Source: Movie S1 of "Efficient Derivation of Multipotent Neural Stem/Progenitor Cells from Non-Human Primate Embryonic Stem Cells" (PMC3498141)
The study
The authors turn common marmoset embryonic stem cells into neural stem/progenitor cells, grown as floating neurospheres, and test which cell types these produce and how the cells behave.

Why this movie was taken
To test the physiology of the differentiated cells. The neurospheres came from embryoid bodies treated with retinoic acid and purmorphamine (a hedgehog pathway activator), and were left to differentiate for 10-11 weeks. Cells were loaded with fluo-4, a dye that is brighter when intracellular calcium is higher, and perfused at room temperature. Electrical field stimulation was a train of 500 microsecond pulses at 40 Hz for 5 s, 25 V/cm, between two platinum wires. Images were taken at 2 Hz with a 20x objective. Single panel; the colours appear to be a false-colour intensity scale, but the key is not given. No clock or scale bar is seen in the first and last frames. The moment of stimulation, the playback timing and whether any part was filmed with the sodium channel blocker tetrodotoxin are not stated for the movie.

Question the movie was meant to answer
Does fluo-4 fluorescence in these cells change with electrical field stimulation, and if so, in which cells and how?

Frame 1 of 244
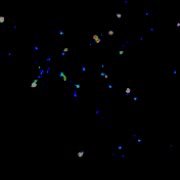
These marmoset cells have had 10-11 weeks to differentiate from neural stem/progenitor cells, and such cultures can hold neurons, glia and leftover progenitors; nothing in this frame identifies which cell is which. At rest, neural cells generally keep cytosolic calcium near 100 nM, with pumps and exchangers exporting it or returning it to the endoplasmic reticulum. In an excitable neuron, a field pulse depolarizes the membrane, sodium channels fire an action potential, and voltage-gated calcium channels then admit calcium faster than it can be cleared, so a 40 Hz train should build up a fluo-4 rise. Glia and progenitors usually lack that full machinery, so the train tests which cells have become functionally excitable.

For now the culture is probably at rest, though the stimulus time is not given. Most visible cells give weak fluo-4 signal as scattered, compact spots, probably somata, while a minority, single or in small clusters, are already much brighter. Those bright cells may hold more calcium through spontaneous activity or poor health, or may simply be thicker or carry more dye, since fluo-4 is not ratiometric. Cells or neurites with little signal could lie unseen in the dark areas, so each cell's change from its own baseline will matter most.

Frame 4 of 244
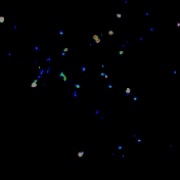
The cells are holding their calcium steady, with influx and clearance apparently in balance. From frame to frame, both the dim somata and the bright minority keep essentially the same fluo-4 level, and no cell shows a sustained rise or fall. The slight crisping of the faintest cells looks like video compression rather than calcium.

If each movie frame is one 2 Hz acquisition, this covers only about 1.5 s. A 40 Hz train driving excitable neurons would probably have begun to raise fluo-4 within that time, so the culture is most likely still unstimulated, although cells unable to respond would look the same.

The steadiness of the bright cells says little about why they are bright. Spontaneous firing is slightly less likely than a standing difference, such as more dye, a thicker soma or chronically raised calcium, but the brightest cells may sit at the top of the display scale, where a further rise would not show. Slow transients lasting many seconds could also go unnoticed here.

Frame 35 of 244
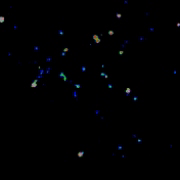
One elongated cell, or tightly joined pair of cells, near the middle of the culture is cycling its calcium while most of its neighbours hold steady. Its fluo-4 signal sinks until about frame 19, then jumps above its starting level and peaks near frame 23, most strongly at one end, and is falling again by frame 35. If playback is 2 Hz, the rise takes about 2 s and the fall more than 6 s, which fits a burst of calcium entry or store release followed by pumping out and reuptake. The initial decline was probably the tail of an earlier transient.

Since most other cells do not rise with it, this is probably spontaneous rather than field-evoked, though a stimulus with a single responder cannot be excluded. A spontaneously firing neuron or a glial calcium oscillation could both produce it; in cultures derived from the human NT2 line, neurons and astrocytes both show spontaneous calcium activity (PMC3342170). One faint cell at the far upper right also dims, perhaps recovering from its own small rise. The other bright cells stay unchanged, which would fit a standing difference, unless they are already at the top of the display scale.

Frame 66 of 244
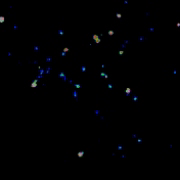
The cell that fired earlier is now clearing its calcium. Fluo-4 in the lower half of the elongated profile drops quickly to about frame 51 and then levels off low. If playback matches the 2 Hz acquisition, that is roughly 8 s, plausible for pumps, exchangers and store reuptake slowed by room temperature, with the dye's own buffering probably adding delay. The upper half declines far less, so this is more likely two touching cells than one soma with freely shared calcium, although a local signal within one cell remains possible.

Meanwhile, an already bright cell above this pair steps up between frames 56 and 61 and stays raised at 66. A bright cell can therefore still change its calcium, so brightness alone does not mark it as inert.

Under these discrete events runs a slower change: a sizeable minority of cells, including one right of centre, have crept upward in fluo-4 since the movie began, while others stay flat. This could be slow calcium loading of individual cells, or dye still becoming active in them; a rise in lamp output would have lifted every cell. Such scattered, unsynchronized changes fit spontaneous signalling better than a shared 40 Hz stimulus, and do not identify neurons or glia.

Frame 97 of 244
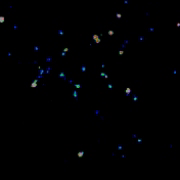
Another cell is raising its calcium while the one that stepped up earlier clears its own, so the signalling is still cell by cell. The elongated cell below and right of the joined pair gains fluo-4 gradually from about frame 72 to 96, most at its lower end, and is near its highest level so far at frame 97. If playback is 2 Hz, that climb lasts about 10-12 s, far slower than the spike-like jump of the pair's lower cell. Slow repeated firing, store release or a glial calcium signal could each let entry outrun removal at this pace.

The bright cell above the pair has fallen by about frame 74 and keeps sinking towards frame 91, reversing its earlier step; its dimmer neighbour barely changes, giving no sign of calcium passing between them. The lower part of the pair fades further, consistent with a slow clearance tail and with two separate cells.

A 5 s train should drive a rise confined to those seconds and shared between excitable cells. This climb is longer and belongs to one cell, with the others flat or still creeping slowly upward, so spontaneous activity remains the likelier cause.

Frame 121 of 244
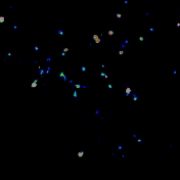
Widely separated cells now raise their calcium together, the first pattern here that looks like a shared stimulus. Until frame 120 the culture shows only slow drift and isolated events: the bright cell above the joined pair steps up again near frame 101, and one very faint cell left of centre loses its signal within about 2 s near frame 106. Then, in the single frame from 120 to 121, about a dozen cells rise. The jump is largest in one cell at the upper right, with smaller gains at the far left, in a faint pair at the upper right and around a bright cell lower right. At 2 Hz this is 0.5 s, too fast and too scattered for a wave passing from cell to cell, and it falls 60 s into the movie, so the 40 Hz train has probably begun.

Two faint elongated bodies left of centre also light up. One is the lower half of the joined pair, which has already signalled on its own; the other lies beside a flat cell and could be a separate cell or its process.

Simultaneous onset favours action-potential-driven entry, but does not prove it without tetrodotoxin. Many cells, including most bright ones and those toward the bottom, hold steady, arguing against a global illumination change. They may lack excitability, or their brightness may mask a rise. Whether the response lasts is not yet shown.

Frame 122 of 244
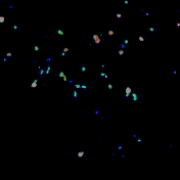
Calcium is now climbing in many cells at once, which makes the 40 Hz train the most likely cause. In a single frame, about 0.5 s if playback is 2 Hz, the number of cells above their resting level doubles from about a dozen to about two dozen, nearly all in the upper and middle culture. The early responders at the upper right and far left climb further, and a previously faint neighbour of the latter appears. Twenty pulses fit into 0.5 s, so calcium entering with each spike would probably add up faster than pumps can remove it.

The response is selective even between touching cells. The faint body beside a flat cell left of centre becomes compact and as bright as that neighbour, so it is more likely a separate responding cell than a neurite. Several mid-field cells and the group near the bottom stay steady; they may be glia, progenitors or immature neurons.

A few of the brightest cells were already at the top of the display scale and cannot show a rise in their centres, but most of them do not widen either, whereas the bright cell lower right does, as expected when more of a cell becomes bright. Sodium-channel dependence remains untested here.

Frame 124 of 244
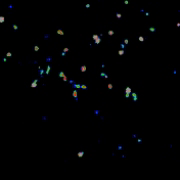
The responding cells are still accumulating calcium, as expected while the 40 Hz train continues and entry outpaces removal. Over two frames, about 1 s or 80 ms of total pulse-on time less than half a pulse width each, is too short for most pumps to catch up, and fluo-4 climbs step by step in the same scattered cells.

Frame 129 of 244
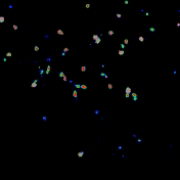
The responding cells are nearing a calcium plateau, as removal begins to balance entry. If playback is 2 Hz, only about 4 s have passed since the first synchronous rise, so the 5 s train may still be running. The right-hand cell of the touching pair below centre and the cell at the upper left of the middle field climb steeply until about frame 127, then more slowly or not at all. Spike failure, calcium-channel inactivation or fluo-4 nearing saturation could also slow the climb. The round central cell may already be slipping back slightly, whereas the far-left early responder holds at the top of the display scale.

Other cells are slower to fill. The faint lower-left cell brightens gradually to frame 129, and a lower mid-field cell creeps up with a small, steady gain. A cell at the upper edge, which had joined by frame 123, pauses and then steps up again sharply between frames 128 and 129. Slower summation, synaptic drive from stimulated neighbours or store release could explain these staggered courses. The group near the bottom stays flat, so the response remains selective.

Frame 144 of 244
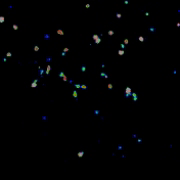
Many responding cells are now clearing calcium, so the train has probably ended. If playback is 2 Hz, a 5 s train beginning near frame 121 would stop around frame 131, just as the round central cell starts its steep fall. Once spiking stops, calcium channels close and pumps, exchangers and stores take over. The fall is quick to about frame 137, then slower as the gradient driving removal shrinks.

Recovery differs between cells. The elongated cell below and left declines gradually, while the right-hand cell of the touching pair holds its peak until about frame 137. The late lower-left responder peaks near frame 137 and has lost much of its signal by 144. Differences in calcium load, after-firing, mitochondrial release or near-saturated dye could explain such delays.

Several cells go on filling after the expected end of the train. The elongated cell left of centre, a faint cell above it and a lower mid-field cell all began to rise with the others near frame 122, but do not peak until about frames 137-142. Their shared onset links them to the stimulus; continued firing, store release or indirect drive from neighbours could prolong the climb. The brightest cells barely change.

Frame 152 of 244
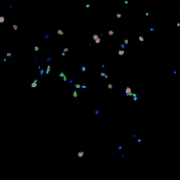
Most stimulated cells are still clearing calcium, and even the late ones now recover well. The right-hand cell of the touching pair below centre, which had held near its peak until about frame 137, loses most of its fluo-4 rise by frame 152, about 4 s at 2 Hz from frame 144, while its left neighbour barely changes. That brisk fall makes weak pumps an unlikely cause of its delay; lingering entry, store or mitochondrial release, or near-saturated dye fits better. The lower part of the joined pair and the upper-left cell also decline, and the faint lower-left cell drops out of view. The bright upper-centre pair, which had risen with the train, slips back too, most clearly in its lower cell. The round central cell has reached its slow tail. Such broad recovery argues against lasting membrane damage by the field.

One cell goes the other way: a small cell tucked beneath the bright right-hand cell, which had shown no clear rise during the train, starts to brighten near frame 145 and is still climbing at 152. If the train ended near frame 131, this begins about 7 s later, so it is probably a spontaneous or indirectly driven event rather than a direct field response.

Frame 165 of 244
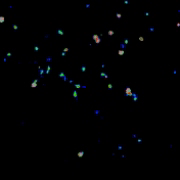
The stimulated cells are still bringing their calcium back down, each at its own pace, while one late riser peaks on its own. The right-hand cell of the touching pair reaches a low level by about frame 156, whereas the lower part of the joined pair lingers at an intermediate level until then and fades to a low level by frame 165. Its upper half hardly changes, again favouring two separate cells. The upper-left and far-left cells fall more gradually, and the elongated cell left of centre, a slow train responder, also declines. Clearance is probably set by each cell's calcium load, pumps, exchangers and stores.

The small cell beneath the bright right-hand cell keeps climbing to about frames 156-160 and is only slightly lower at frame 165, so its rise lasts at least 10 s if playback is 2 Hz. A long, isolated event out of step with its neighbours suggests slow store release, repeated firing or glial signalling, but cannot separate spontaneous from synaptic activity.

The round central cell, many bright cells and the group near the bottom stay nearly steady, so general photobleaching cannot readily explain the selective fall.

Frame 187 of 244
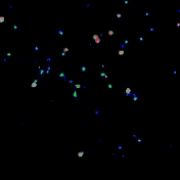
Most of the remaining stimulated cells are finishing their calcium clearance, while one bright cell starts a new rise of its own. The upper-right early responder and the upper-left cell sink steadily to low fluo-4 levels, and the elongated cell left of centre also fades. If playback is 2 Hz and the train ended near frame 131, this tail lasts almost 30 s. Mitochondria releasing stored calcium, together with pumps slowed at room temperature, probably stretch it out.

The small cell beneath the bright right-hand cell completes its late transient, dropping steeply between about frames 167 and 183. The bright cell touching it, which had widened during the train, shrinks back towards its resting outline over the same period. Both could simply be clearing separately, so their overlap is no evidence that they share calcium.

The bright cell above the joined pair brightens again around frame 183, while its dimmer neighbour changes little. It had stepped up near frames 59 and 101, and more modestly about the time of the train, so this repeat, amid general recovery, supports recurrent spontaneous activity that survives the train, though not its cell type.

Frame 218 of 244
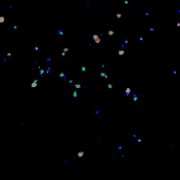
Most of the culture has now settled towards a calcium steady state, with only the slowest stimulated cells still clearing. The upper-right early responder loses a little more fluo-4 and the upper-left cell dims slightly, while most others hold nearly level. If playback is 2 Hz and the train ended near frame 131, this is over 40 s later, so entry and removal have probably rebalanced in most cells. Several responders, such as the far-left and round central cells, still sit above their level just before the train.

A slow upward creep continues in some cells, including a few left of centre that responded little or not at all to the train. The same creep ran through the minute before the train, so it is not a new response; gradual calcium loading or dye activation could cause it, and it blurs how much of any remaining elevation is slow recovery.

One isolated event stands out: a very faint cell near the bottom, left of the bright one there, comes into view between about frames 214 and 218. Spontaneous store release, slow glial signalling or weak synaptic drive could cause it. The lack of another shared rise supports the frame 121-131 response being stimulus-driven.

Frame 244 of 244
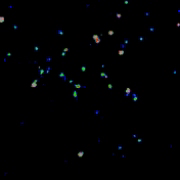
The culture is close to a calcium steady state, with entry and removal roughly balanced in nearly every cell and no second synchronous rise. If playback is 2 Hz, this interval adds about 13 s of quiet. The responding right-hand cell of the touching pair stays almost back at its dark resting level. The round central cell holds level too, but above where it stood before the train, so it has stopped falling without fully recovering; slow loading of the kind seen before the train may account for part of that offset.

Only small, isolated changes remain. The very faint cell that appeared near the bottom by frame 218 fades again, so its rise was temporary. The upper cell of the bright-and-dim pair left of centre, the one that brightened near frame 183, loses some fluo-4 signal while its neighbour stays steady, consistent with clearance after a spontaneous event.

Overall, a scattered subset showed one synchronous, largely reversible rise, most likely evoked by the train and consistent with neuronal excitability. Without a stimulus marker, tetrodotoxin comparison or cell markers, the movie alone cannot prove sodium-channel dependence or neuronal identity.

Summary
In an excitable cell, a field pulse triggers action potentials. These open calcium channels, and calcium builds up during a fast train until spiking stops and pumps, exchangers and stores remove it. Times here assume 2 Hz playback.

For the first 60 s (to frame 120), a few cells rose and fell independently, and about a third crept slowly upward while the rest stayed flat. Within one frame, at 121, about a dozen separated cells rose together; two dozen were up by frame 122 and over 30, about half of those visible at any time, by frame 124. Individual cells peaked 1-11 s after onset and lost half their rise about 6-23 s after onset. One small cell rose alone near frame 145, during recovery.

By frame 244 (about 122 s), the culture was nearly steady. Many responders were back near their pre-train levels, allowing for the slow creep, but the round central cell and far-left responder remained higher.

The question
Partly. Fluo-4 very probably changes with stimulation, in a subset of cells. Frames 121-129 show a synchronous rise in separated cells, including some invisible beforehand; frames 129-187 show cell-specific decay. The rise starts almost exactly 60 s in, and some cells begin to fall about 5 s later, as a 5 s train would predict, but the movie does not mark the stimulus. The group near the bottom and several mid-field cells stay flat, arguing against a global artefact. A few of the brightest cells are at the top of the display scale; their outlines do not widen, but a rise in them could be hidden. The response fits spike-driven calcium entry in neurons, although electrical stimulation can also raise calcium in astrocytes (PMC11405283, PMC10060658). Without tetrodotoxin or cell markers here, neither sodium-channel dependence nor identity is shown, and a single rise cannot show repeatability.

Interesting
1. Two cells were clearly active both spontaneously and with the train: the lower cell of the joined pair (frames 20-23 and 122) and the elongated cell below it (frames 72-96 and 123). They may be more mature neurons, though the second cell's slow first rise could also be glial. The overlap is clear, its meaning uncertain. Test with tetrodotoxin, glutamate-receptor blockers, patch clamp and later staining.

2. The far-left and round central cells stayed above their pre-train level about 55 s after the peak, by more than their earlier upward creep would predict. This could reflect slow clearance or lasting entry. Confidence is moderate; the right-of-centre responder's offset is about what its creep alone would give. Test with longer recordings, unstimulated controls, a ratiometric dye and physiological temperature.

3. Responders cluster in the upper and middle field; of about 13 cells in the lower part, only two rise, one weakly and one late. This could mean regional differentiation, or an uneven field or dye load. The pattern is clear, its cause unknown. Test by rotating the electrodes, applying high potassium to reveal voltage-gated calcium entry, and staining the same cells for neuronal and glial markers.

